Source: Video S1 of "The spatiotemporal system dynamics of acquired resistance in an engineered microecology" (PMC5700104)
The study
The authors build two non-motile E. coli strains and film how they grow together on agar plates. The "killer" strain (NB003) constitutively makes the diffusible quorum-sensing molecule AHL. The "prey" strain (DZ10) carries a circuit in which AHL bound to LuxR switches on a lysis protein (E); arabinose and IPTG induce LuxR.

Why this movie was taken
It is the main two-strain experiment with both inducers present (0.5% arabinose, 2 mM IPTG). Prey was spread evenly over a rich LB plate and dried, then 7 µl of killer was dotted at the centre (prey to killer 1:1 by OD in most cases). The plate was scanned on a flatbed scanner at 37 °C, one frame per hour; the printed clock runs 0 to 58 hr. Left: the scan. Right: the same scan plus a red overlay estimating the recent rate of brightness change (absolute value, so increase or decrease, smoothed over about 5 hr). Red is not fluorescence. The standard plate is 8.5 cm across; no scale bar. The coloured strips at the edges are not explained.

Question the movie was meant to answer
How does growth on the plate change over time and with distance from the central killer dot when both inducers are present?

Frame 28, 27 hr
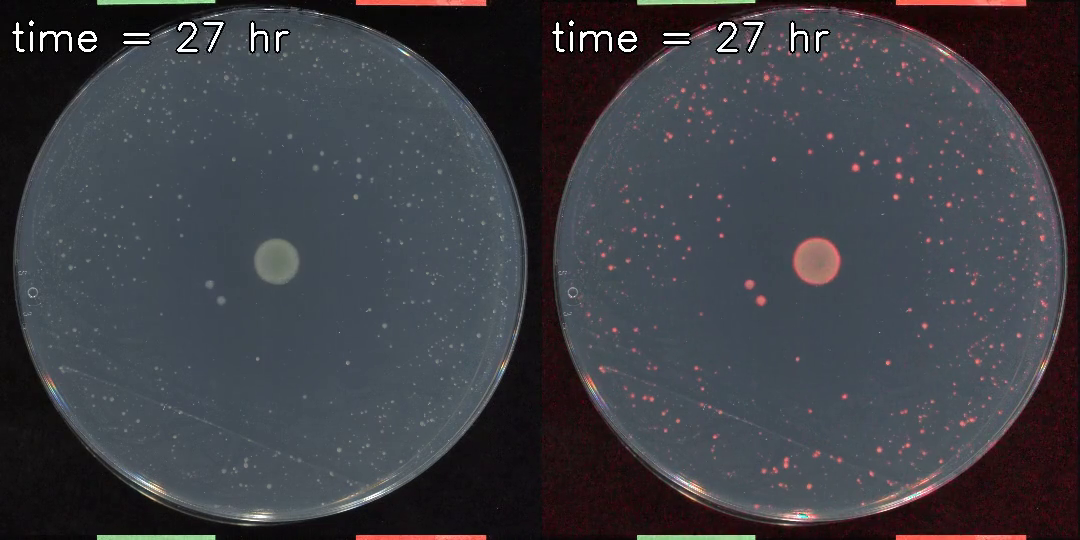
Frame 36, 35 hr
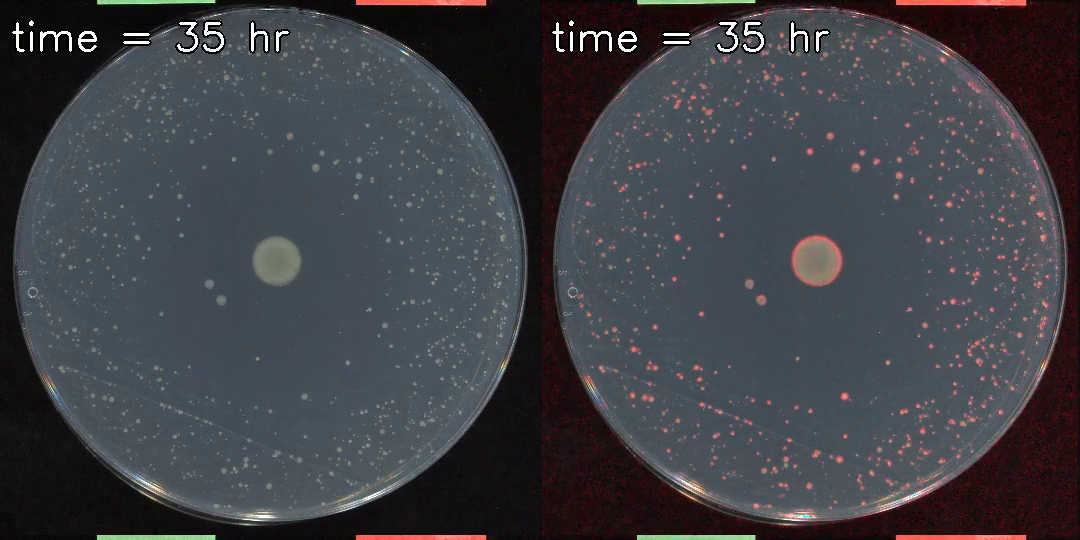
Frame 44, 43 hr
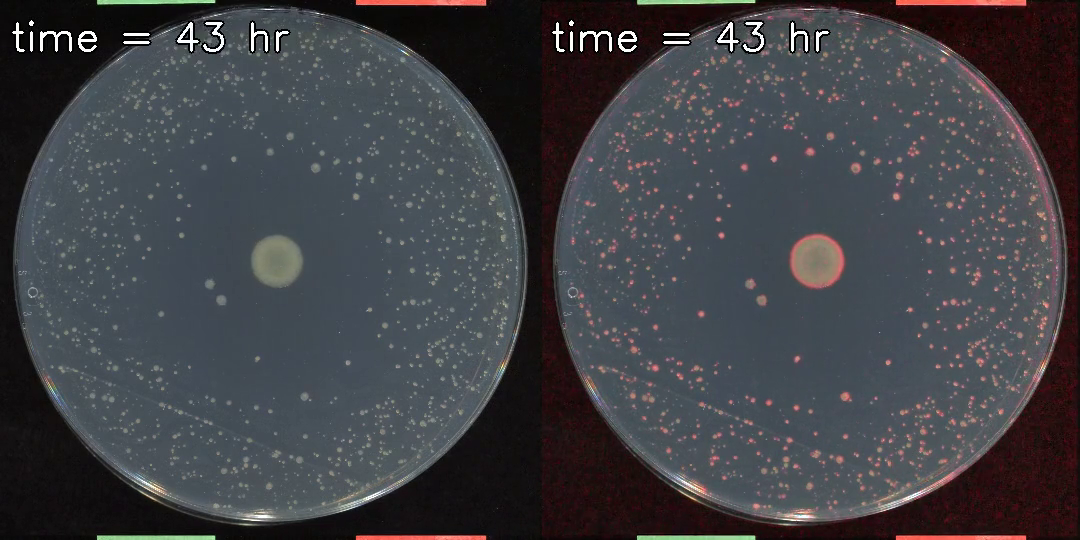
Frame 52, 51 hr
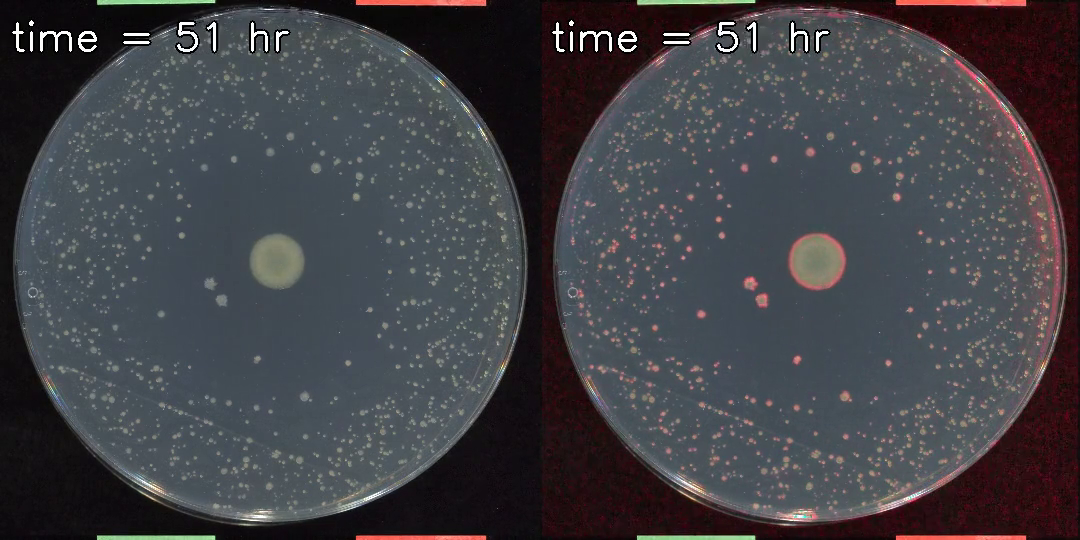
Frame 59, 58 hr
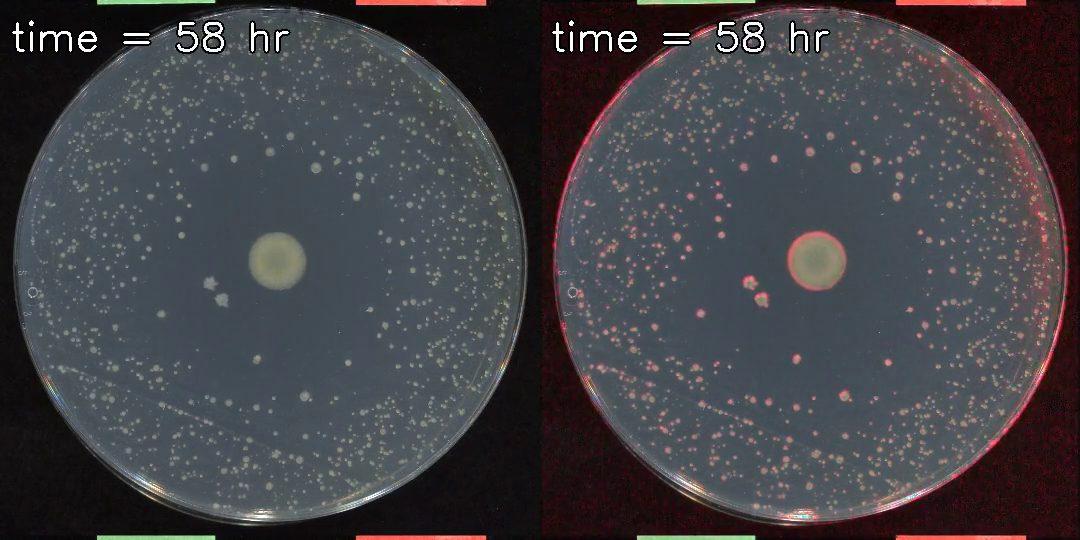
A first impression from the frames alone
Separate escapee colonies in the AHL zone resume growth at about the same time. Seen: both near colonies, quiet for several hours, regain edge activity at about 43 to 46 hr and push out lobes over the same hours. The isolated colony about 1.6 cm away also becomes strongly active and turns irregular or elongated by about 48 hr. Inference: independent new mutations should not coincide, so a shared trigger is a better reading than the notes' new-mutant idea alone. Candidates are a fall in local AHL (acyl-homoserine lactones hydrolyse at alkaline pH, and E. coli on LB raises pH), loss of arabinose through consumption, or a switch of nutrient. Discrete lobes could then be variants already present that the change released. The paper's lysis circuit would then be weakening late, though ordinary prey show no recovery.

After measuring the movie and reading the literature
Stalled survivor colonies later sprout several outgrowths
Two bacterial colonies that survived close to the killer nearly stopped spreading for about ten hours and then sprouted several lobes within about two hours of each other, but a third lobed survivor restarted about four hours earlier and most other colonies on this one plate slowed down instead, so a common restart is not shown and the cause is untested.

On this plate, prey bacteria carry a lysis circuit that AHL from the central killer switches on, and a few colonies grow inside the cleared zone. The first reader saw separate survivors resume growth together and proposed a shared trigger.

What could not be tested comes first: no lobe was sequenced, AHL, pH, arabinose and ampicillin were not measured, and there is no replicate movie. The cause stays open.

Three of 30 fitted objects show a stall followed by lobes, and two of those three restart together. At 1.11 and 1.17 cm the colonies slowed to 4-9 um/h near 30-33 h and resumed at 17-20 um/h at 43-44.5 and 42.5 h, with lobes visible from frames 44-46. Agar brightness and image drift rule out a scanner step. The third, at 1.67 cm, restarts at 38-39.5 h, with a greyer side lobe already visible at frames 38-42. Of the 30, 17 slowed and 5 were flat; of 8 classed as accelerating, three had only just appeared. Colonies at 1.68 and 1.82 cm slow down when the pair speed up. So a simultaneous restart across the zone is not shown.

With AHL dotted instead of the killer, the nearest colonies stay round and mostly slow, with at most a weak late rise. Without inducers, irregular colonies ring the killer but I could not time them.

The best reading, at about 50%, is that faster variants break out of stalled, partly resistant colonies, each on its own clock. The paper found mixed resistance and IS10 insertions in the plasmid lysis gene of two resistant colonies; mixed plasmid copies sorting out later could give several lobes without several new mutations, which is inference.

Two measurements go against it. The round colony at 1.70 cm, on another side of the killer, accelerates at 37.5-39.5 h, like the 1.67 cm colony. And among the six colonies that clearly speed up after early appearance, nearer ones restart later (about -0.89, worked by hand from checks after seeing the data, with some times threshold-dependent; the tool value with late objects was -0.12). That would suit a zone shrinking inward, so a distance-dependent release keeps about 30%. Ampicillin loss and a lysis-regrowth cycle are less likely; the cores did not dim.

The paper shows the lobed colonies in Fig. 2D without discussing them. Late mutant outgrowth on ageing colonies is known. Sequencing lobes against cores, and timing restarts by distance on replicate plates, would decide.

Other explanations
(1) Local release reaching colonies in order of distance or near the pair only (AHL decay, inducer loss, sugar switch): about 30%. For: pair at 42.5 and 43-44.5 h; after-the-fact later-when-nearer order (about -0.89, n=6). Against: lobes rather than even ring growth, lobes also towards the killer; colonies at 1.64, 1.68 and 1.82 cm show no matching restart; 1.68 and 1.82 cm slow at 42-44 h; killer keeps expanding. (2) Ampicillin loss letting plasmid-free cells escape: about 7%. The plates contain ampicillin and the E/luxR plasmid carries that marker; beta-lactamase clearing is established knowledge; no direct evidence. (3) Protein-E lysis and regrowth cycle with plasmid amplification (ePop): about 6%. Against: core brightness did not fall during the stall. (4) Mechanical or drying-driven edge instability, or merged founders: about 5%; could give the two-part 1.67 cm shape. (5) Scanner, alignment or compression artefact: about 2%.

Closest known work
NEAREST OPENED: PMC4183559 (passages): mutant subpopulations go on growing on ageing Salmonella colonies using acetate; same kind (late variants in a stationary colony); differs in weeks-long ageing and no lysis circuit. What is left as new here is only the case: hour-by-hour lobed outgrowth of 3 survivors near an AHL source. PMC5700104 (opened): same plate; resistant colonies and IS10 in E; no within-colony restart found. PMC2912849 (passages): protein E circuit gives lysis and regrowth through plasmid amplification; same toxin, liquid culture, no lobes. PMC10399855 (passages): plasmid alleles segregate by drift; supports plausibility only. PMC6722413 (abstract only): mutants emerge on ageing B. subtilis colonies. PMC3315454 and PMC5493792 (abstracts only): beneficial mutants surf or form sectors at colony fronts. PMC8417073 (abstract only): antibiotic breakdown helps beta-lactam-resistant mutants establish; bears on the ampicillin rival.

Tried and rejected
Automatic restart counting by area flagged 8 of 32 in S1, 11 of 21 in S2 and several in S3; it fires on merging neighbours and few-pixel colonies, so it was not used as evidence, but it does not show restarts to be unique to S1. One-break fits miss the 1.11 cm restart (28 h; 46.5 h). CORRECTION to my first version: I said the trend of later restart nearer the killer vanished when all colonies were used; that calculation included three late-appearing objects that are not restarts and left out 1.11 cm. Without them it returns (about -0.89, n=6, by hand, after the fact) and is now reported against my reading. Two-break times for 1.68, 1.82, 1.84 and 1.96 cm depend on threshold. A permutation test of clustering was not run.

